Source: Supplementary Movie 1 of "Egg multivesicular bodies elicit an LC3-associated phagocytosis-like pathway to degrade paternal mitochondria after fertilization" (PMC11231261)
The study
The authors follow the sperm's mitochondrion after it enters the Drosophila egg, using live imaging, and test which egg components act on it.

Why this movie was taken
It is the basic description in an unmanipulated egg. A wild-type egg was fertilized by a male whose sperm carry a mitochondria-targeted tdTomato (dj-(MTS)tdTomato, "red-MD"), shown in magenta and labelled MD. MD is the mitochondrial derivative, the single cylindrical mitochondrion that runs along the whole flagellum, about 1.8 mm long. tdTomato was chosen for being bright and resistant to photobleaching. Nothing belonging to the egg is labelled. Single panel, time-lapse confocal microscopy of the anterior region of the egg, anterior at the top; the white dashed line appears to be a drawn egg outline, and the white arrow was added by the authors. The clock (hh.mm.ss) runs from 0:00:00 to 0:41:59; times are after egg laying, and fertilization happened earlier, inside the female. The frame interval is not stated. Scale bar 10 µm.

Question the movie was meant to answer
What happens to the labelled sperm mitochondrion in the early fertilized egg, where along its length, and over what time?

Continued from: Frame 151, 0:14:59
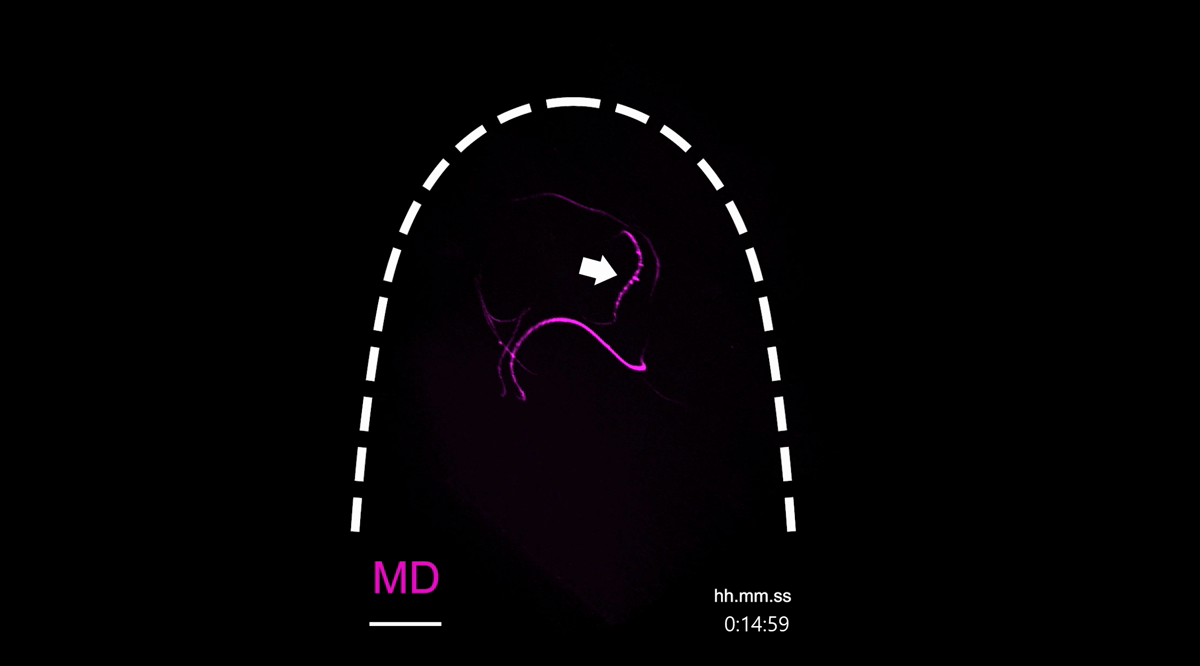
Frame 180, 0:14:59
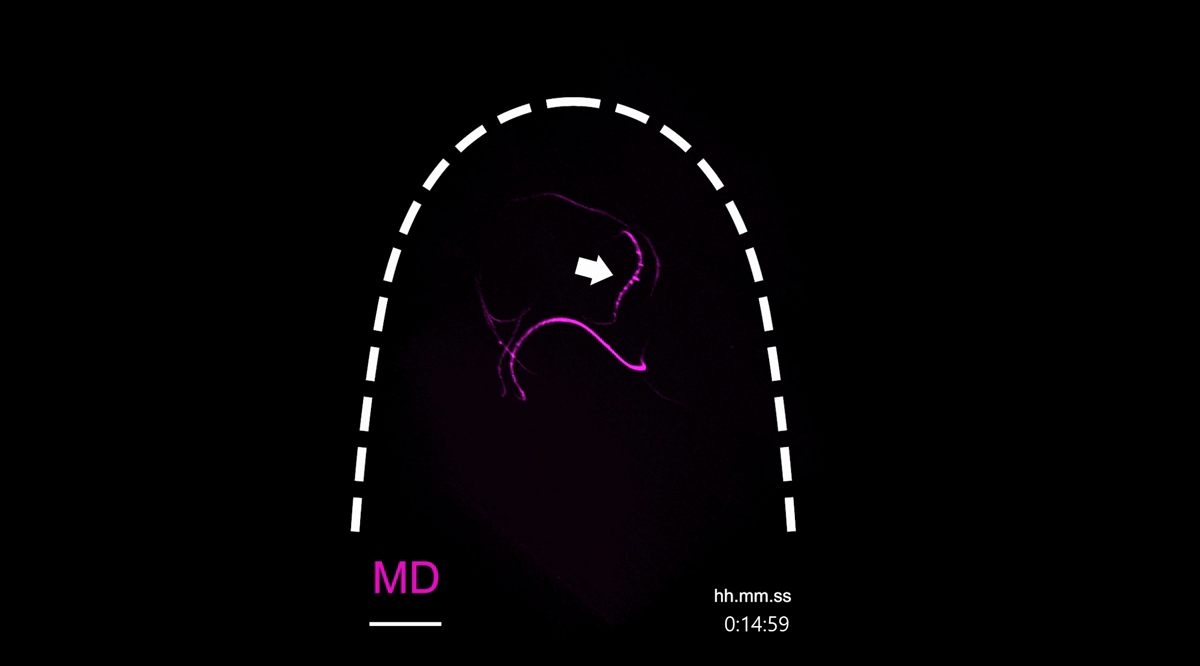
The sperm's MD has not changed: the clock still reads 0:14:59 and this is the same time point held on screen, so the buds and knots in the arrowed loop have neither detached nor been reabsorbed. The hold says nothing about how fast the MD breaks down.

The held view does show that the clearest buds lie on the same side of the strand, the side away from the arrow, while most other knots sit on its midline. It also shows successive states along the long segment: granular and partly beaded on its far descending limb, slightly rough nearing the crest, then smooth and bright up to the sharp turn. This gradient fits beading that spreads along the mitochondrion from an affected region. The faint anterior arc, which is the same strand as the dimmed limb followed anteriorly past the arrow, is dim yet mostly smooth, so dimness alone does not mark fragmentation and may partly reflect depth. If beading is spreading, the crest should become granular next.

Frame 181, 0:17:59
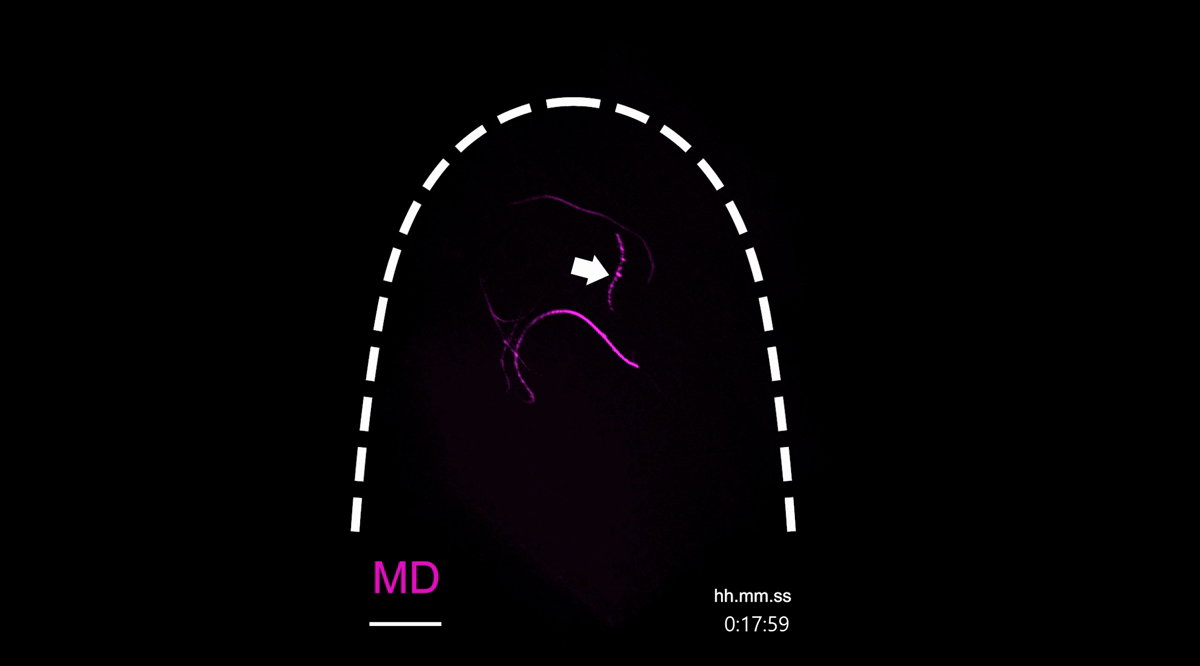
The MD by the arrow keeps its buds while the strand that carries them fades. The same two knots beside and just anterior to the arrow, still about 2 µm apart and still offset to one side, are now compact and stand out as the brightest points of the row. The strand between the knots has become thin, and the loop's signal per length has fallen by about another quarter. Every neck still holds at least about a quarter of its neighbours' signal, well above background, so the strand is not yet shown to be cut. The buds have not left the tail either, so if they are pieces being released they are still attached or held close, perhaps by unlabelled egg membranes. The stretch has straightened, and its thin posterior extension has disappeared, through loss or a shift in depth.

The long segment bears out the spreading prediction: fine granularity now reaches the crest, while the far limb behind it has become dimmer and more clearly beaded. Beyond the crest the MD remains bright and mostly smooth, apart from one small bulge that could be a new site. Breakdown in this segment thus seems to advance along the mitochondrion. The faint anterior arc stays smooth and no dimmer, which argues against bleaching as the cause.

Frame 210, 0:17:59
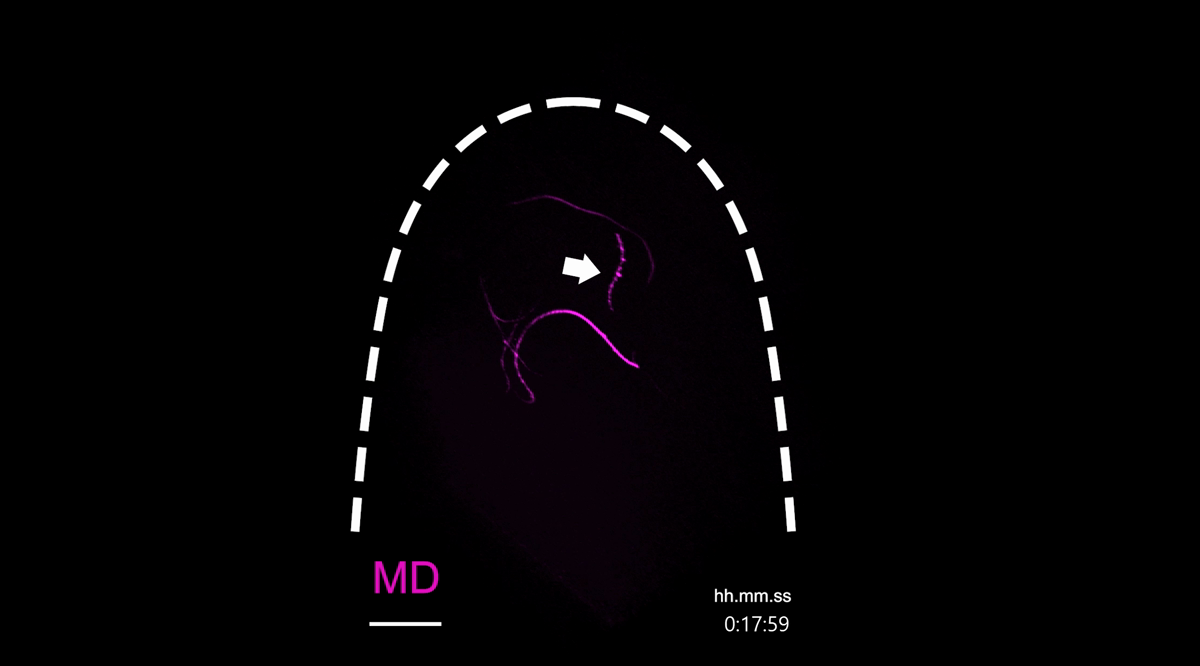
The sperm's MD has not changed. The clock still reads 0:17:59, and only the authors' arrow has moved, so the knots and buds have neither separated further nor rejoined, and the hold says nothing about how fast the MD breaks down.

The held view does show that the fine grains near the crest of the long segment are fairly regular, closely spaced and in line with the tail, while the knots by the arrow are larger, unevenly spaced, unequal in brightness and in places pushed out to one side. Fine constrictions may therefore come first, with some sites then gathering MD material into larger lateral buds while the strand between them loses matrix tdTomato, though this order is inferred by comparing two sites. At the sharp turn, only a faint stub remains of the limb that once ran past the arrowed stretch, so that link is no longer visible; a break, matrix loss or a shift in depth could each explain it. If the sequence is right, the crest should next become coarsely knotted.

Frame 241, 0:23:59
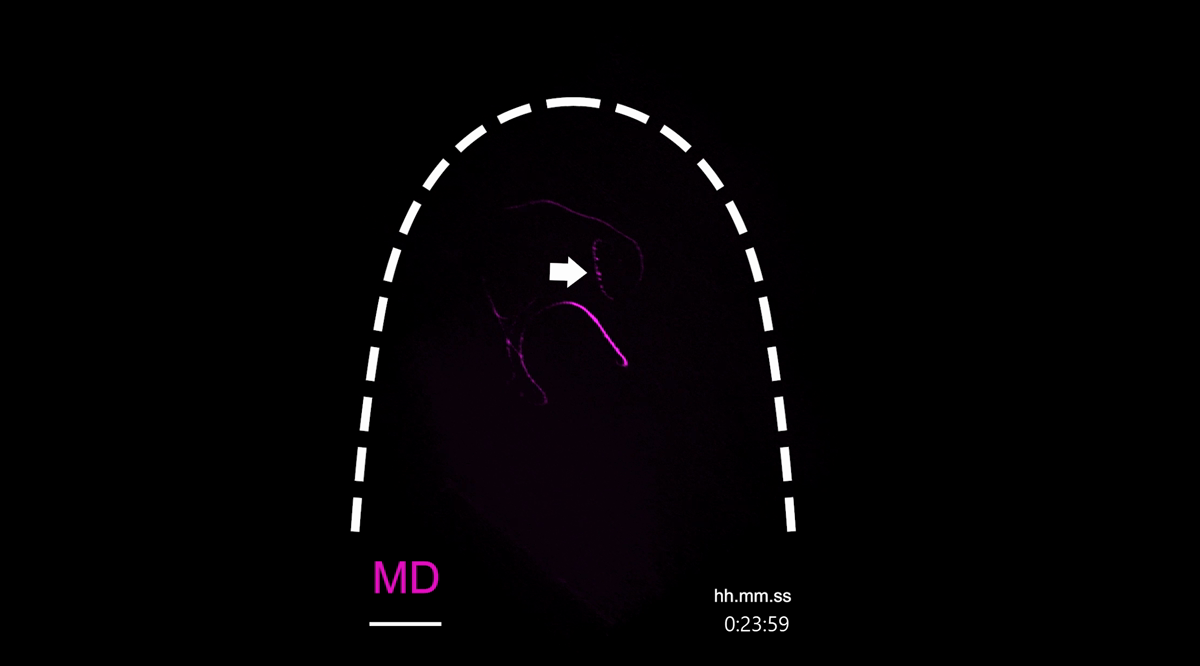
The MD by the arrow is now reduced to a dim strand studded with a few bright buds, and its first clear gaps have opened. In six minutes its signal per length has fallen by about 60%, and two or three necks are dark or nearly so, while others still carry faint signal. The two lateral buds are still about 2 µm apart and on the same side of the strand as at 0:14:59, so for nine minutes they have outlasted the strand beneath them without visibly drifting away. They may be MD material packaged beside the tail, in egg vesicles that are unlabelled. Drift in depth could add to the dimming.

In the long segment, the border between weakened and bright MD has retreated about 3 µm along the tail, over the crest. Behind it, the once-thick cylinder is a thin, dim, granular strand; ahead, it stays bright and mostly continuous, so the loss is local and not simply bleaching. The crest did not become coarsely knotted as I predicted, so large knots are not a necessary stage. At the sharp turn the MD now curls into a small hook, suggesting a bend there rather than a simple cut end. The faint anterior arc remains smooth and unbroken, though it has dimmed by about a third, so neighbouring stretches still differ in fate or timing.

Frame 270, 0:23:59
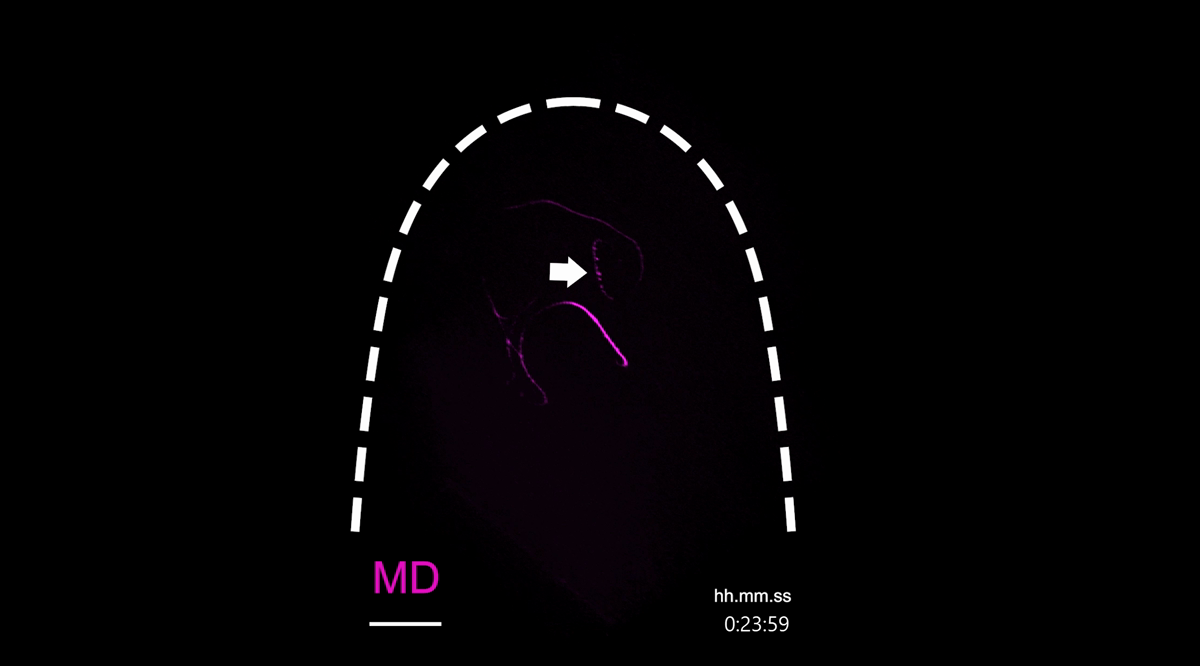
The sperm's MD has not changed. The clock still reads 0:23:59 and this is the same time point held on screen, so the fragments by the arrow have neither dispersed nor faded further, and the hold says nothing about how fast the egg breaks the MD down.

The held view does qualify the idea of an advancing border. At the crest, the bright MD tapers over a few microns into the dim granular strand, so the transition is graded and could partly reflect a sloping tail. The dimmest part also lies just behind the crest, while the beaded strand farther along is somewhat brighter. Simple spread from the far limb would probably leave the earliest-affected part dimmest, although other strands cross there and its identity is uncertain. If matrix loss is truly spreading, the remaining bright segment should become granular and shorten toward the hook; if depth dominates, signal behind the crest should return.

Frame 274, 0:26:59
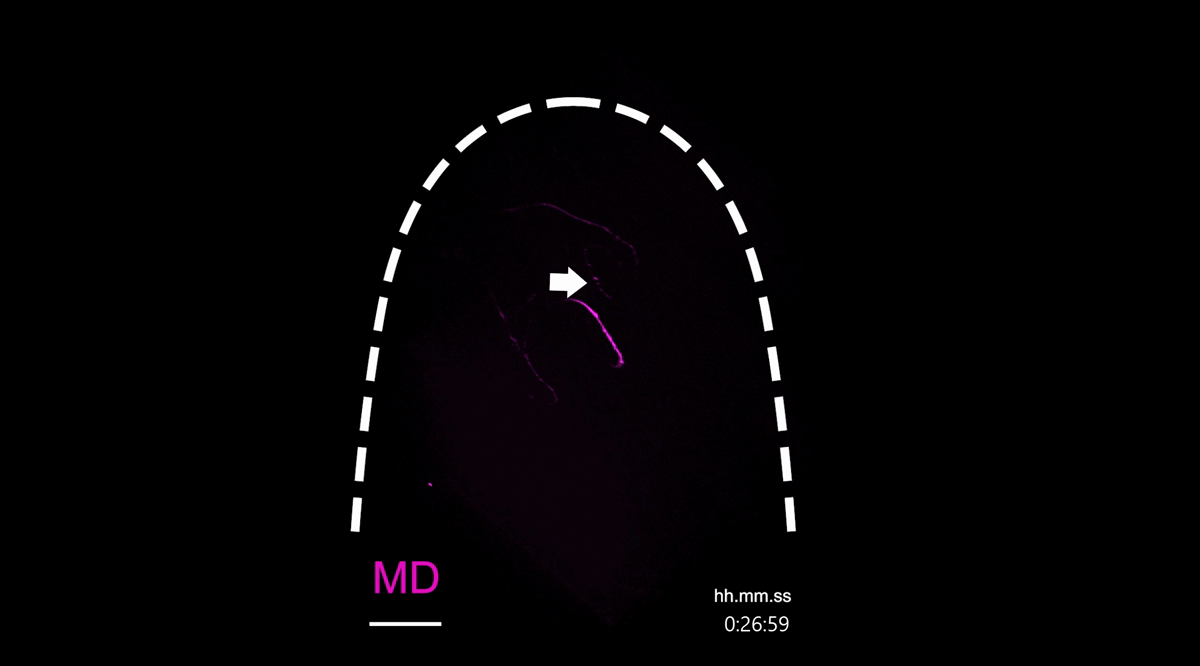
The egg is dismantling the MD further, and both predictions for matrix loss are beginning to hold. The bright segment has shortened by about a micron at the crest, and the dim strand behind it has nearly vanished rather than returning. What remains of that segment has lost a further fifth or so of its signal, and its outline is now uneven, with small bulges and narrower stretches, as the arrowed loop looked when it first beaded. Unlike the loop, it had already thinned a great deal while smooth. By the arrow, only a few small specks stay visible, the brightest being the bud that sat beside the arrow, so most of the strand there has probably lost its matrix tdTomato.

The anterior arc, until now smooth, has dimmed, and small grains have appeared on its descending side, so it was probably delayed rather than spared. Because the faint strands all dimmed together, a small shift in depth may contribute; the unequal losses between strands argue against bleaching alone. The hook's faint curl now extends farther, confirming that the MD bends there rather than ending in a cut.

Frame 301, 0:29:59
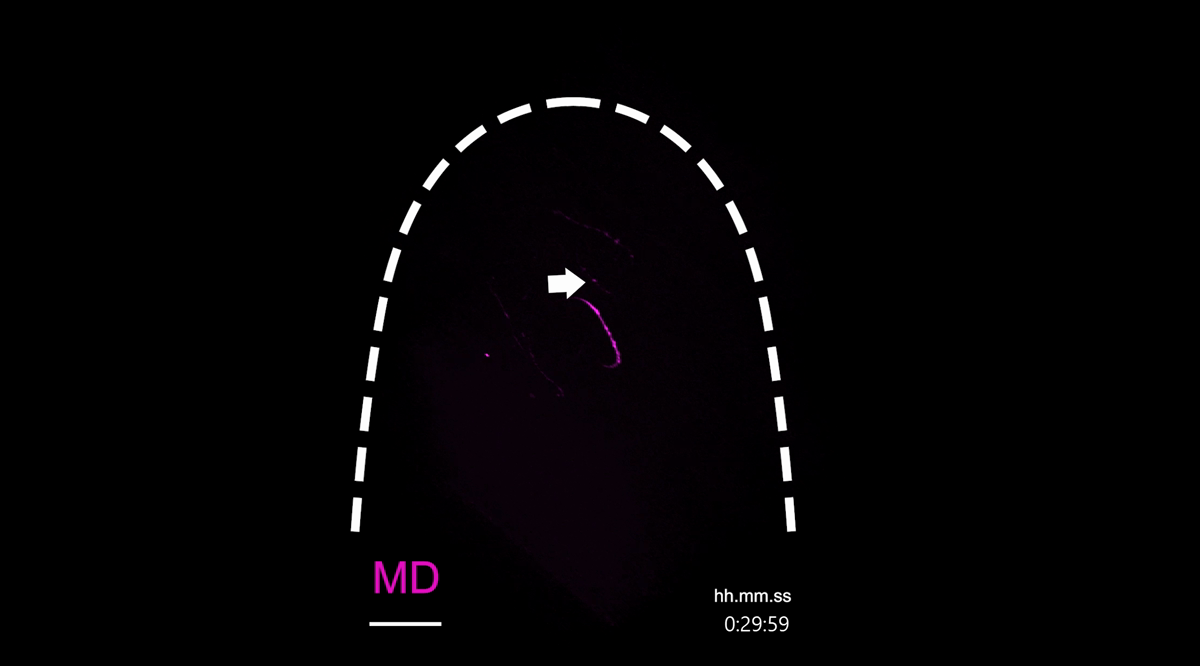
The egg's breakdown of the MD has now reached the anterior arc, the stretch that stayed smooth longest. In three minutes its signal per length has halved and it has become a short, thin, granular strand, still joined in places by a fine thread; its far end is no longer visible. This supports delayed breakdown rather than protection. By the arrow, only one or two clear specks remain, so matrix tdTomato there is nearly gone, probably through continued degradation of the buds and fragments. The long strand across from the bright segment has also thinned and dimmed, though a shared shift in depth could contribute to these losses.

The bright segment is still connected, but its bulges and narrower necks are more pronounced, as expected if it is now entering the beading stage. It has shortened only slightly at the crest. At the opposite end, the hook now shows a longer, brighter curl. That gain is best explained by the tail moving into the imaged depth, so the apparent end at the turn was at least partly a depth effect, not a degradation border.

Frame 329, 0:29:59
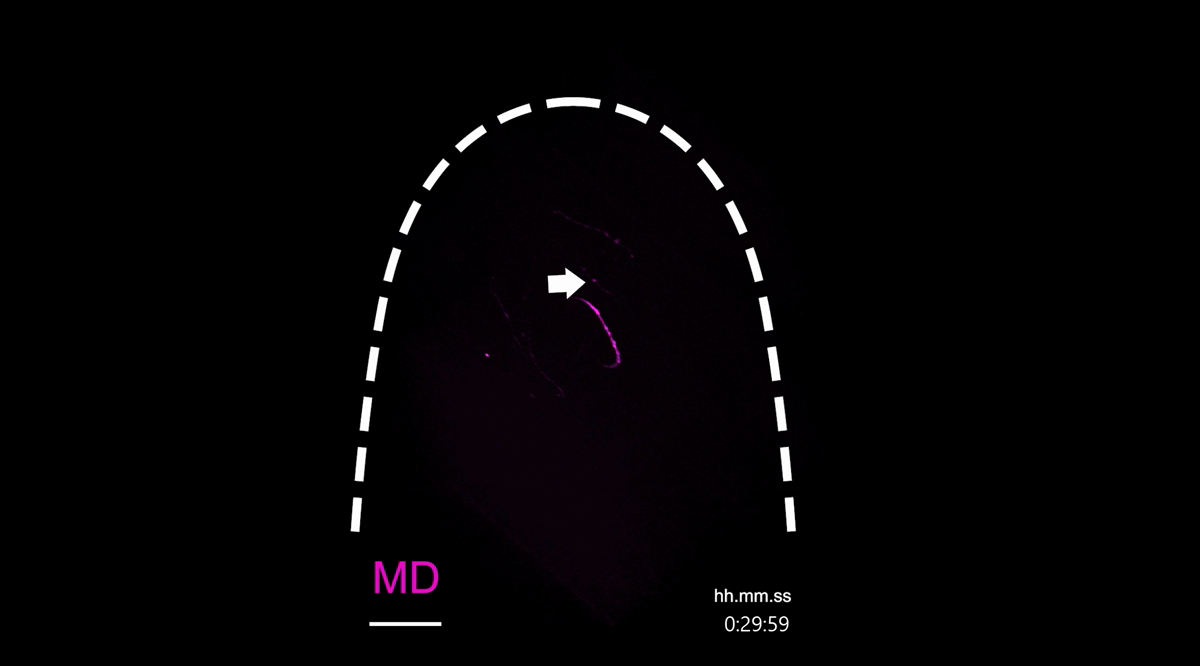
The sperm's MD has not changed. The clock still reads 0:29:59 and this is the same time point held on screen, so the bright segment's bulges have neither separated nor smoothed out, and the hold says nothing about how fast the egg breaks the MD down.

The held view does show that a fine, dim thread still joins several grains of the anterior arc, so the mitochondrion there is thinned and granular but not clearly severed. One compact spot, well away from the bright segment, stands out because it is far brighter than the strands near it and has no visible MD attached. Similar lone specks showed near the anterior end of the egg at 0:08:59 and near its side at 0:26:59, each at one time point only, and the first came before any stretch had broken. So this spot need not be a fragment from the stretches in view: it could be a mobile piece of MD from elsewhere, tail crossing the imaged depth nearly end-on, or a particle unrelated to the sperm. A fragment held in place should dim there, whereas a crossing tail should lengthen into a strand if it tilts.

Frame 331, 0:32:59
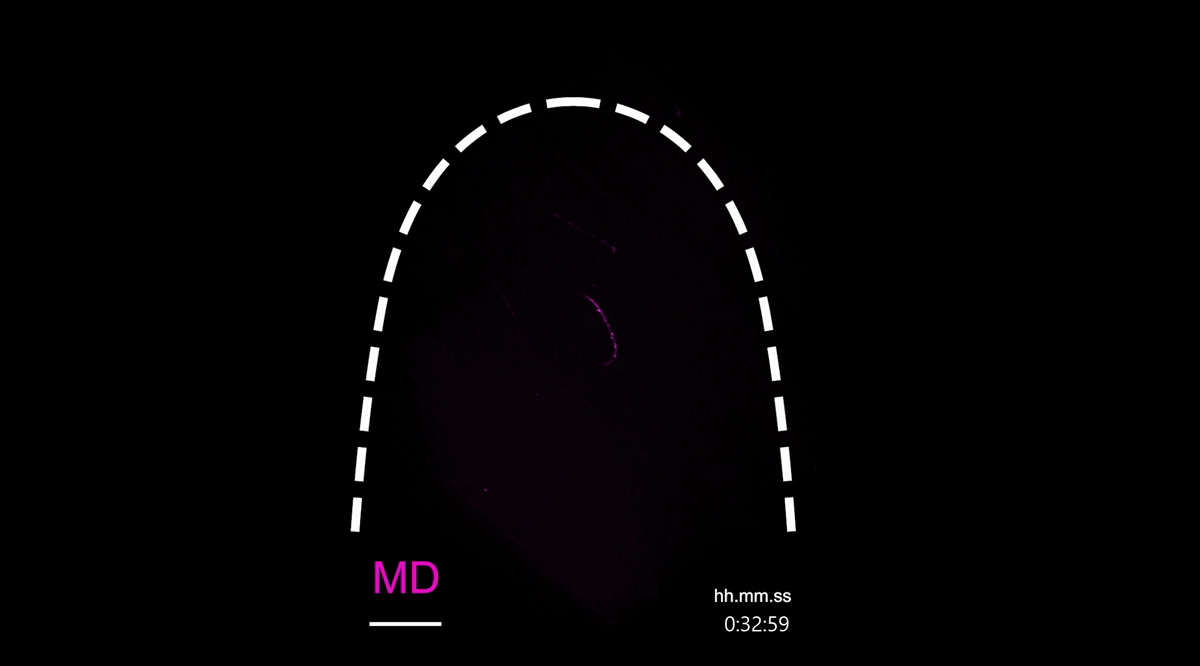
The last bright stretch of the MD has now entered the beading stage along nearly its whole length. Its bulges have resolved into compact knots of matrix tdTomato joined by thin, dim necks, a form the arrowed loop took about 20 minutes earlier. The order differs, however: the loop beaded while still full, whereas this stretch had lost more than half of its signal per length before distinct knots appeared, and it has halved again in the last three minutes. The stretch has barely shortened, so this step looks like many constrictions forming along it rather than erosion from one end. Most necks still carry signal, so it is not clearly severed.

Elsewhere the arrowed fragments are almost gone, and the long strand across from the bright stretch is reduced to a faint piece. Because every stretch dimmed in this interval, a depth shift may contribute, but neither that nor bleaching would readily create new knots.

The compact bright spot has left its place, neither dimming there nor lengthening into a strand; a speck now lies roughly 19 µm farther posterior, but whether it is the same object carried by cytoplasmic flow cannot be told.

